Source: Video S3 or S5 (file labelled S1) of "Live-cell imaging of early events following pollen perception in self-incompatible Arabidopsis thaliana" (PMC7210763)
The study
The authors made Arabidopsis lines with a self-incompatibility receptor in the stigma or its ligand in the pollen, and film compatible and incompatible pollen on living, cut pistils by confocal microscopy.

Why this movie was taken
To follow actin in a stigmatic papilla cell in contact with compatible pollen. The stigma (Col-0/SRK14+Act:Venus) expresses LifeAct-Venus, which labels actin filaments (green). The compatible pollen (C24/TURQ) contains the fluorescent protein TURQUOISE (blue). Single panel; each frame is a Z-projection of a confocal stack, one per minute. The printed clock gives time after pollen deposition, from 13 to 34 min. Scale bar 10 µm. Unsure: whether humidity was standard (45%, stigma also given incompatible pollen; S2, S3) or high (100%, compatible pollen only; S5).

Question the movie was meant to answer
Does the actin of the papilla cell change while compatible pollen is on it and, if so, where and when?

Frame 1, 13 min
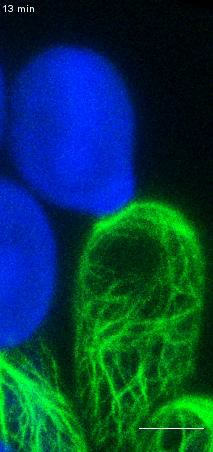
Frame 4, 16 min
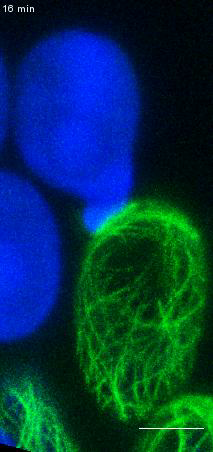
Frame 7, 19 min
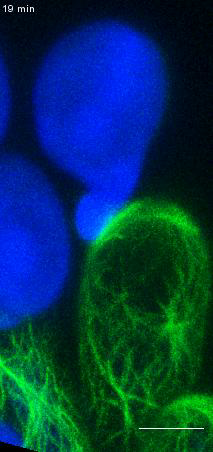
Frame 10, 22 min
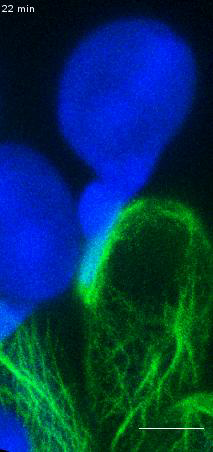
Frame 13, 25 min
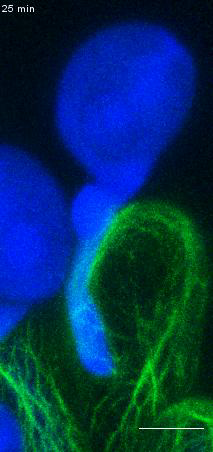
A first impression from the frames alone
Tube stalls, swells into a bulb, then breaks out as a narrower tube, like an appressorium. Seen: the stubby tube slows by 19 min, swells to a rounded bulb, then sends a narrower extension along the flank and accelerates. The bulb keeps its shape outside to 34 min. Inference: turgor may build against the cuticle or wall until it yields, or enzymatic loosening may set the delay. The shape recalls the swollen penetration structures of fungal pathogens, and the movie cannot tell force from digestion.

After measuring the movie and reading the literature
Pollen tube grows slowly, swells, then speeds up
One compatible pollen tube crept along for about six minutes and rounded up on the surface of the stigma cell, then sent out a faster and at first thinner extension; the source paper already plots slow-then-fast growth and pictures this bulb, and the bulb with a tight neck was seen in only one of the three tubes followed.

A compatible pollen tube must leave its grain, cross the surface of a stigma papilla and run inside the papilla wall. The first reader saw this tube stall, swell into a bulb and break out narrower, and thought of a fungal appressorium. The tests that would decide this (wall label, changed turgor, altered cuticle) cannot be run on these movies, and cause is untested.

What is seen: the tip advances 0.3-1.2 um/min until 20 min, then 2.4 rising to about 5 um/min. It is slow from the start and does not stop. The outside part rounds from 5.0 um at 18 min to 6.5 um at 20 min and stays. The extension starts at about 2.1-3.3 um, then reaches 4.3-5.0 um.

The switch from slow to fast recurs in 2 of 2 other compatible tubes followed closely. The marked bulb with a tight neck does not: 1 of 3 in all. In the S3 file, at the same threshold, the stub is 6.2-7.0, the waist 4.5-4.7 and the inner tube 6.2-6.4 um, and the stub swells only about 0.5 um.

A second grain closes onto the bulb during 15-20 min and adjoins the neck in the projection; past it the tube widens. Squeezing is plausible, not shown: the neck's measured width depends on threshold because of that grain, depth is lost, and the comparison tubes grew in drier air.

The appressorium reading goes too far. The Fig. S6 legend says incompatible tubes in humid air have 'an enlarged extremity' (its panel C is not on the page), and 11 of 11 stayed outside the FM4-64 layer. Swelling therefore does not need entry, the reader's own refutation. But the one incompatible tube I measured tapers with no bulb, so being blocked does not always swell a tube either.

The source paper holds the core. Fig. 7A appears to show this same cell, bulb included; Fig. 7C plots slow then fast growth for 36 humid and 14 standard tubes; Fig. 7D shows a compatible tube under the surface layer, 9 of 9. Supplementary Figs S2, S4, S5 and S7 add no bulb. The passages read do not remark on the compatible bulb. Growth between wall layers and its dependence on wall stiffness are known, as is constriction through gaps, and a pollen tube-oomycete comparison is already cited.

What is left is one unremarked bulb and its widths, beside an interfering grain. That swelling and slow time report the resistance of the papilla surface remains a modest, untested idea.

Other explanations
1. Turgor-loaded, appressorium-like bulb (first reader). Tests needed: wall label, turgor change, tubes on altered cuticle; none can be run here. For: rounding precedes the fast phase, and the extension starts narrow, in 1 of 3 tubes. Against: no bulb with tight neck in the other 2; Fig. S6's legend says incompatible humid tubes 'have an enlarged extremity' and 11/11 stayed outside, so swelling does not need entry, which is the reader's own refuting condition. Yet these blocked tubes also fit swelling caused by hindered extension, and the single incompatible tube I could measure tapers steadily from about 3.7 um at the tip to 11 um with no bulb (28-34 min), which fits neither the legend nor blocked-so-swells. About 10%.
2. Enzymatic loosening sets the delay: not testable here; may coexist with entry.
3. Slow early growth is simply germination, not a barrier. For: compatible and incompatible tubes are equally slow for 3 min (Fig. 7C); growth here is slow from first emergence. Against: slow growth lasts about 6 min and ends as papilla actin covers the tube. As whole cause about 15%; as contributor likely.
4. Artefact of projection, saturation or drift: stable apex, few saturated pixels, same shape in Fig. 7A. Under 5% for the bulb; neck width is genuinely uncertain.

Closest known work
Nearest: PMC7210763 (source; opened by passage, with figures). Same: this cell pictured, slow-fast growth plotted, enlarged tips stated for blocked incompatible tubes. Left as new: only the unremarked bulb in one compatible tube and its widths.
PMC7462616 (opened by passage): tubes cross the cuticle and grow between two wall layers, making an outer bump and inner invagination; growth is faster in softer papillae. No bulb or entry delay in the passages read.
PMC12148235 (opened by passage): models the tube held between wall layers, radius 2.4 um (close to the late width here); cites a 2023 preprint by Riglet et al. comparing stigma invasion by pollen tube and oomycete (not opened), so the pathogen comparison itself is not new.
PMC5431147 (opened by passage): tubes of about 8 um constrict to cross 1 um artificial gaps; similar narrowing, in a device.

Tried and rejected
First automatic tip and width measurement in the S3 file failed (jumped to grain edge, oblique chord); replaced in a check. Fixed-direction widths before 20 min include the grain: not used. My first comparison used threshold 150 in the main movie and 120 in S3, which was unfair; a check repeats both at the same thresholds: S3's widths fall by about 0.4 um and its waist ratio barely changes, while the main neck proves threshold-dependent. An apparent widening of the grain-neck gap at 31-34 min would argue against squeezing; scaled to local brightness the gap signal does not change, so it fits bleaching of the grain. S4 protrusion values at 18-19 min caught the wrong corner of the grain and were dropped. Output for the incompatible stub was cut off at 36 min, so 36-38 min were not read numerically.

